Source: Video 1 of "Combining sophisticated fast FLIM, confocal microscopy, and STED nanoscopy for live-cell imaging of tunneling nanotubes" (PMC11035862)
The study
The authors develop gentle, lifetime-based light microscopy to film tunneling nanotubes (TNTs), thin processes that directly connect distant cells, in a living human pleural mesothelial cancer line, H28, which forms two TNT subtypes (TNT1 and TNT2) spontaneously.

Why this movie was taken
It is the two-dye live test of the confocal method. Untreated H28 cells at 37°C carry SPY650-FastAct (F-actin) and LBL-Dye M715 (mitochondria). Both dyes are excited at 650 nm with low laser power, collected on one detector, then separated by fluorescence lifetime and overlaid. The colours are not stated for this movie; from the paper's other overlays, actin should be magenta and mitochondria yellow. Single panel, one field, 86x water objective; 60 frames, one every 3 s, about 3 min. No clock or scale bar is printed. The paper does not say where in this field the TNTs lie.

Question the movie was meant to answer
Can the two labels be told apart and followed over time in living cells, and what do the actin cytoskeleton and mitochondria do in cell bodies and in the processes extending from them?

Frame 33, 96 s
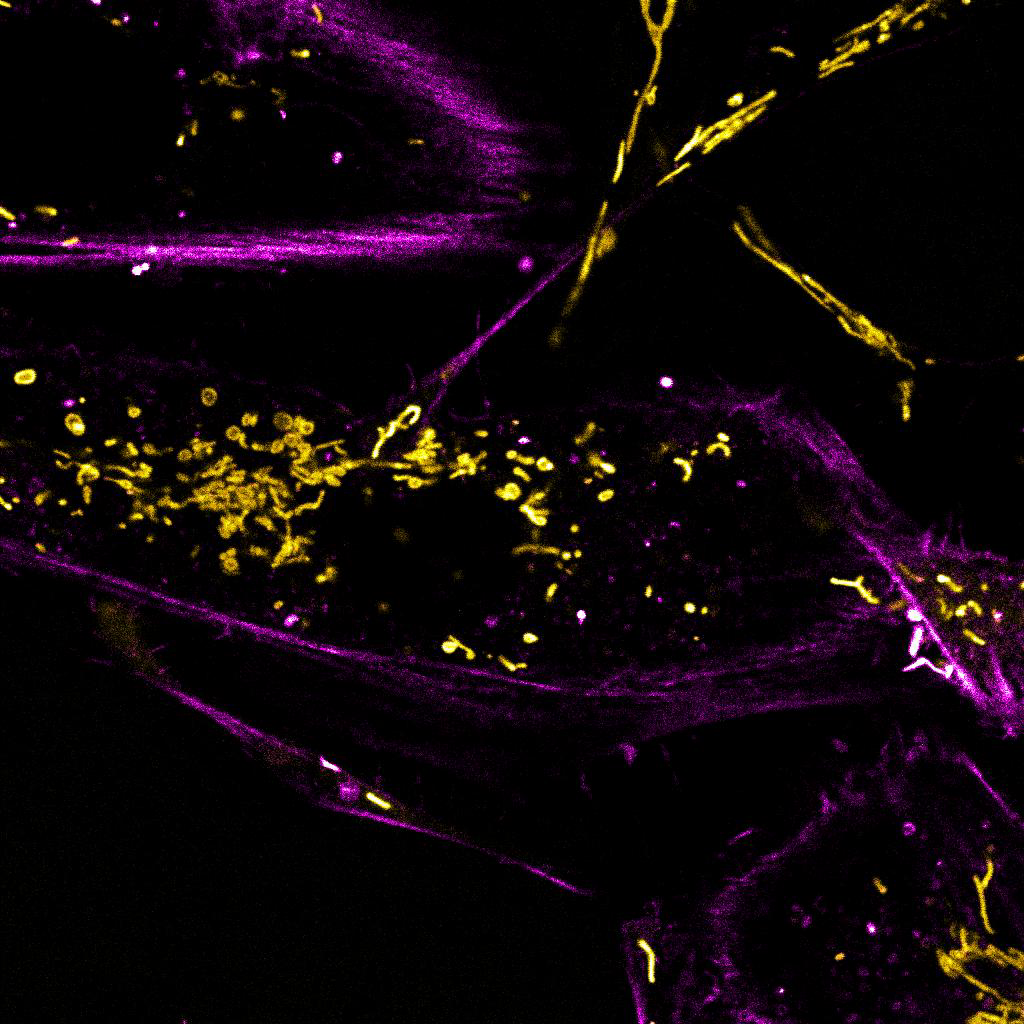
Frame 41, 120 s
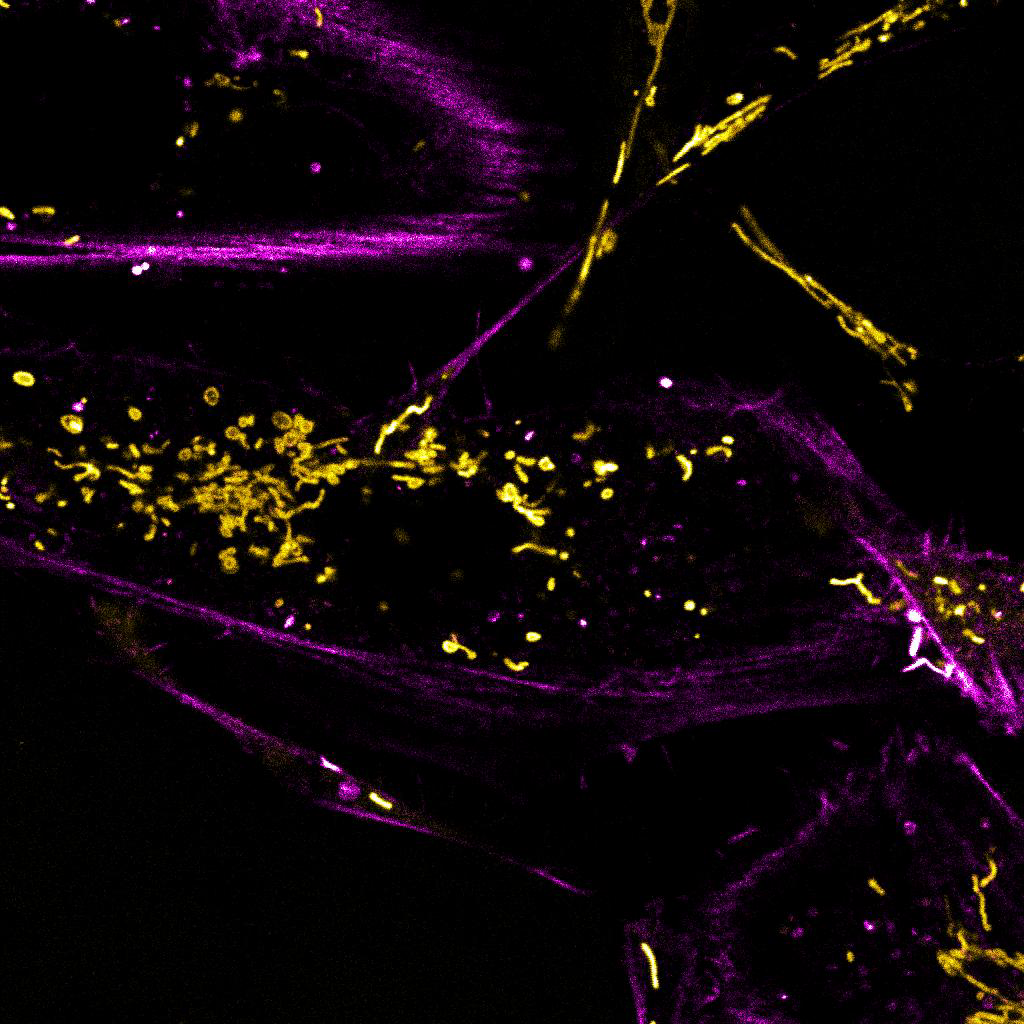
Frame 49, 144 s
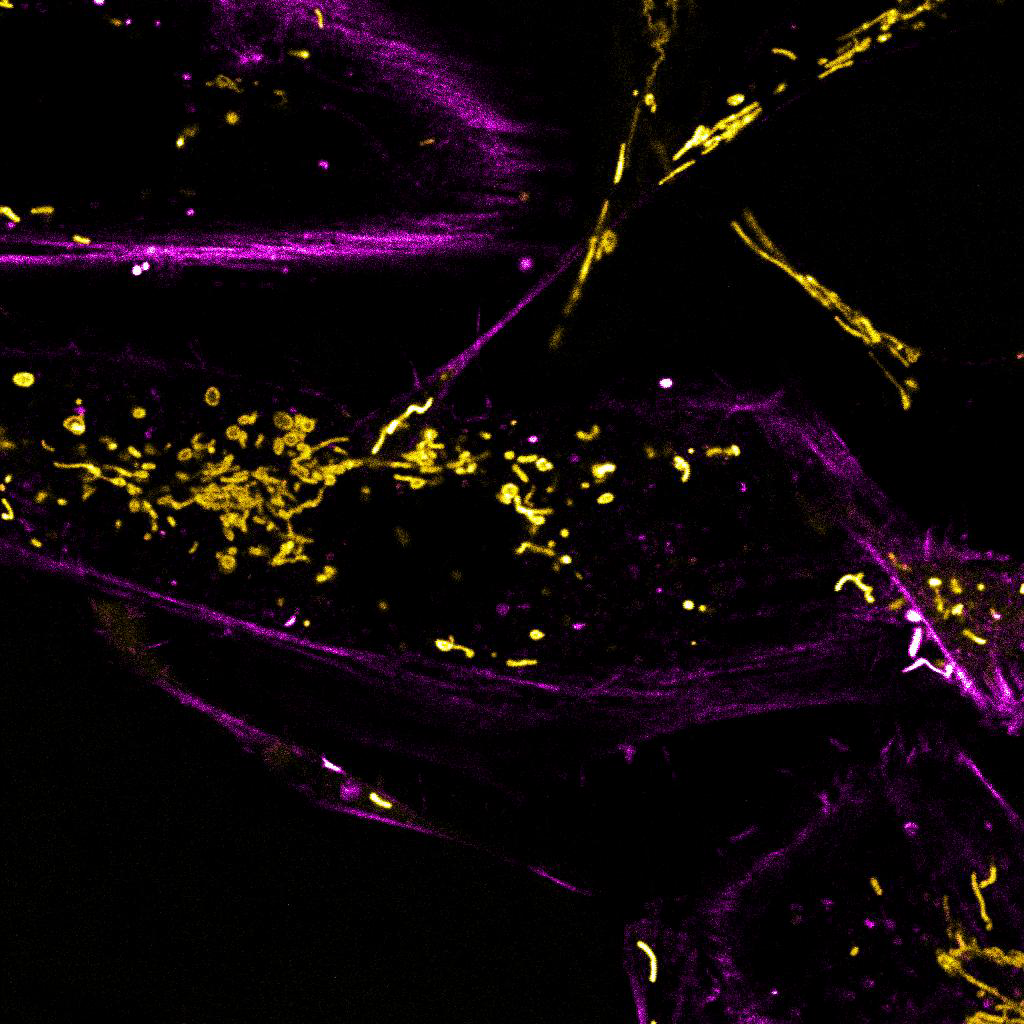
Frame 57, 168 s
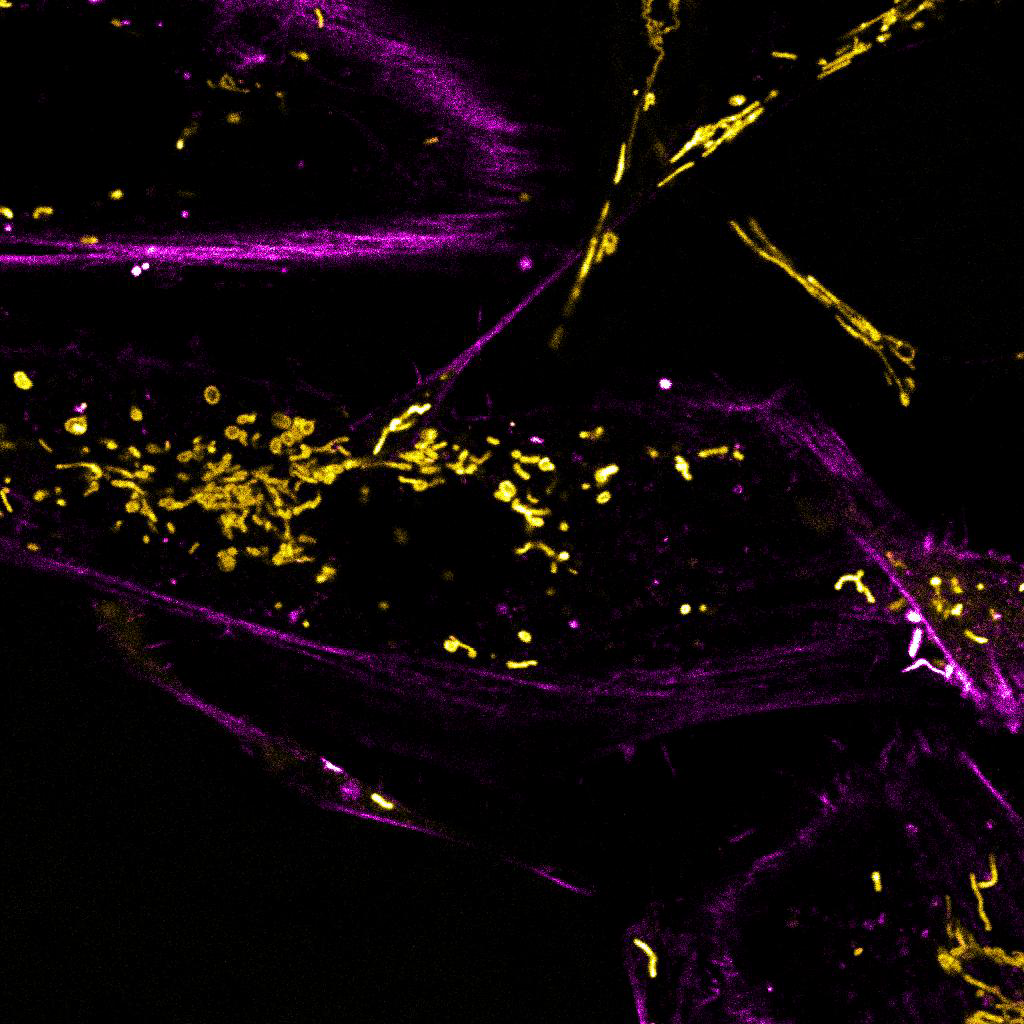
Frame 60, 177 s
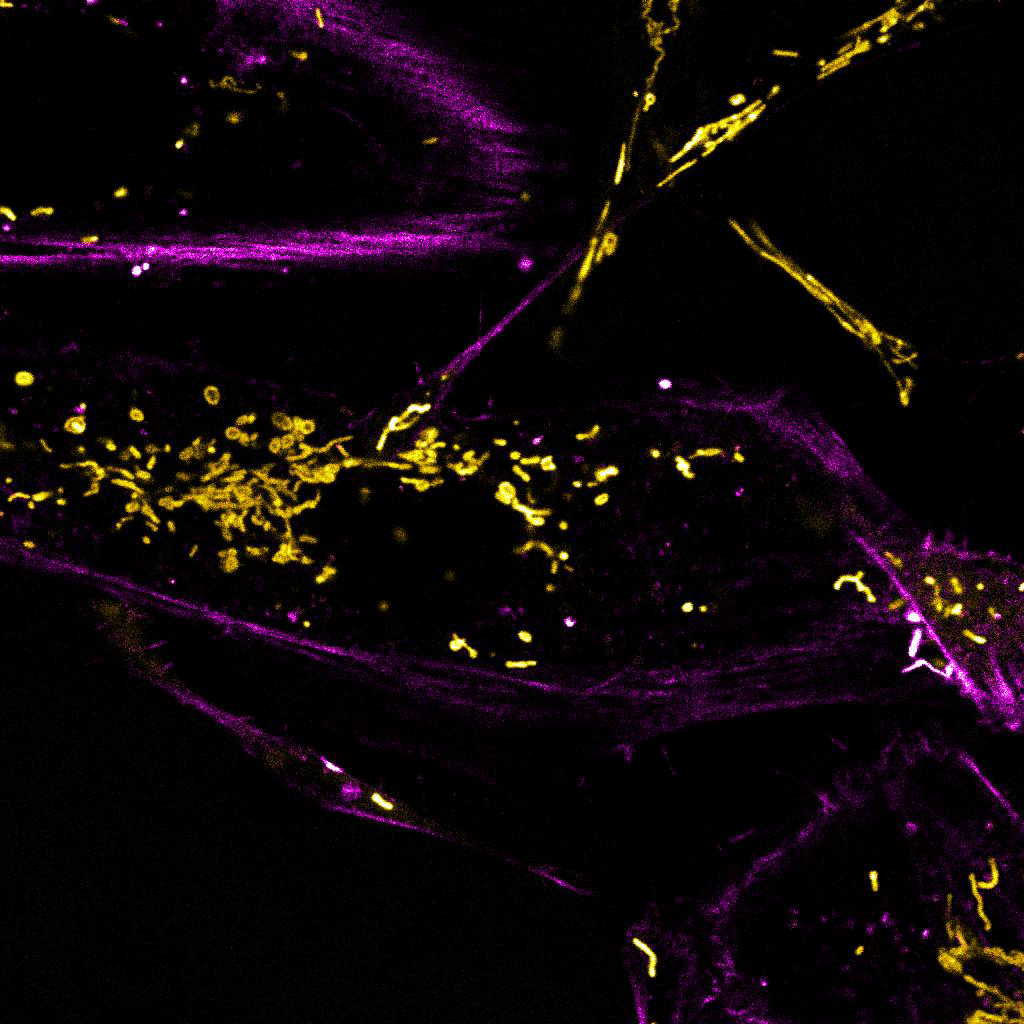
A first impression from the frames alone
One mitochondrial strand dims, spreads into a web at its fork and then turns zigzag, while organelles in neighbouring extensions stay bright. Seen: the strand is bright and smooth early, the crotch of its fork fills into a web at about 84-93 s, its signal then falls progressively, and it changes from smooth to zigzag at 141-144 s and stays that way. Adjacent organelles under the same light keep their signal, so uniform bleaching is a poor explanation. Known: mitochondrial dyes can lose signal on depolarisation, and microtubules help keep mitochondria straight. Inference: one organelle may lose potential or dye and then lose tension or support, so that it buckles. The order (web, dimming, sudden buckling) makes a local failure of membrane or support worth testing. A local depth change remains a serious alternative.

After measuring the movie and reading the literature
One mitochondrion swells, dims, then crumples
In one process of one living cancer cell, a branched mitochondrion abruptly thickens at about 90 s, loses about two-thirds of its displayed dye signal over the next minute while a faint glow appears around it and close neighbours stay bright, and then its upper part crumples into a lasting zigzag within 3 s.

Untested first: nobody has shown that this dye reports membrane potential, and there is no z-stack, second mitochondrial marker, raw lifetime or light-dose series. What follows is one event in one process of one movie.

Seen. A forked, branched mitochondrion in a process barely stained for actin is smooth and bright for 84 s. Between frames 29 and 31 its arms, stem and lower tip thicken and the crotch fills. The frame-to-frame change is 0.148, against a previous maximum of 0.040, and nearby bundles do not jump. Then it dims: four of four stem segments reach half signal at 114-123 s and end at 0.31-0.35, while the right bundle holds 1.07 and a touching separate organelle stays bright. Meanwhile a faint yellow haze around it rises three- to fourfold, then declines. At 141-144 s the upper stem and arms buckle. Single-frame ridge fits come close to what noise can give, but four-frame means step from 0.19 to 0.46 px and stay there, and the shape mostly persists.

Inferred. Swelling with loss of potential in one electrically continuous organelle, dye escaping to the cytosol, then mechanical collapse, explains most of this. Light as the trigger is plausible and untested, as is lost tension or support.

Against. The left arm was already dimming before the jump, and an adjacent rod loses 30%. Magenta on the strand falls less than yellow, so its share rises from 0.13 to 0.22: a lifetime shift may contribute. A whole-field count of 88 objects does not single the strand out; six small ones end lower, possibly by moving. The lower stem hardly buckles. None of three other movies shows a clear repeat on partial sampling.

Defocus is less likely: the strand does not widen and a fine zigzag is resolved late. Uniform bleaching fails on the neighbours.

The source paper reports only presence and movement of mitochondria. Fig 3C crops the strand out, Fig S3A gives a static phasor plot and Fig S4 only global intensity for other dyes. Its authors deferred metabolic tests.

The kind of event is known: swelling with dye leaking to the cytoplasm under STED light (PMC9907107), illumination-induced swelling (PMC8161535) and single-organelle laser depolarisation (PMC6856616). Uncoupled mitochondria usually shorten to spheroids within minutes (PMC5762872). What remains is the delay of about 55 s before sudden buckling, in one organelle, which I did not find in the passages read.

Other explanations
(a) Tilt or focus change (about 0.12). For: one plane, and other processes lie at different depths. Against: width does not grow, a fine zigzag is resolved later, neighbours stay sharp, haze not expected. Needs a z-stack.
(b) Uniform bleaching (<0.03): close neighbours hold 0.70-1.36.
(c) Selective bleaching of this organelle (about 0.08). For: adjacent rod to 0.70, early left-arm decline. Against: delayed switch, thickening, haze.
(d) Lifetime shift out of the yellow unmixing window (about 0.12 as main cause, possible contributor). For: only unmixed overlays are public; Fig S3A shows selection by a circle near 1.2 ns; blue/green on the strand rises 0.13 to 0.22. Against: blue itself falls (21.8 to 13.8), so the lost yellow is not moved wholesale to magenta, and the shape changes. Photons outside both circles would be invisible.
(e) Microtubule loss as the cause of the zigzag (about 0.1 for that step): no tubulin label.
(f) Zigzag as low-signal noise (about 0.1): single frames are near the noise limit, but 4-frame means and shape persistence oppose it.

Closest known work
Nearest, opened in passages: PMC9907107. Live STED of mitochondria: the less protected dye PKMO 0.9 gives drastic swelling with diffusion of the signal, and leak into the cytoplasm is read as a potential drop. Same: swelling plus dye spread. Different: STED light, many mitochondria; no single-organelle event or late zigzag in the passages read. What is left as new is only the delayed zigzag in one organelle.

PMC6856616 (passages): a single mitochondrion loses about 85% of TMRE in laser-induced flickering, then repolarises; also cites Amchenkova 1988, a filament losing potential along its length after local laser damage. Different: slower here, no clear recovery within the film, with swelling and crumpling.

PMC8161535 (passages): extensive illumination causes swelling, then round hollow mitochondria.

PMC5762872 (passages): CCCP collapses potential in seconds; tubes become spheroids or rings in minutes, some bent first. Different: drug, whole cell, no zigzag in what was read.

PMC10627182 (passages): another far-red, potential-dependent dye and laser-flash depolarisation.

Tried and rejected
Stage drift or spliced frames (none). Focus glitch (neighbours do not jump). A long path tracing jumped onto the side organelle and gave meaningless tortuosity; replaced by a restricted ridge fit and then tested against noise. Loss map and whole-field object count are dominated by small, possibly moving mitochondria and cannot show uniqueness. The web-interior box drifted off the structure and is not used. My earlier statement that no magenta compensates was unmeasured; now measured, magenta falls but its share rises. First reader's timing refined: the jump involves the whole strand at 84-90 s, not only the web.

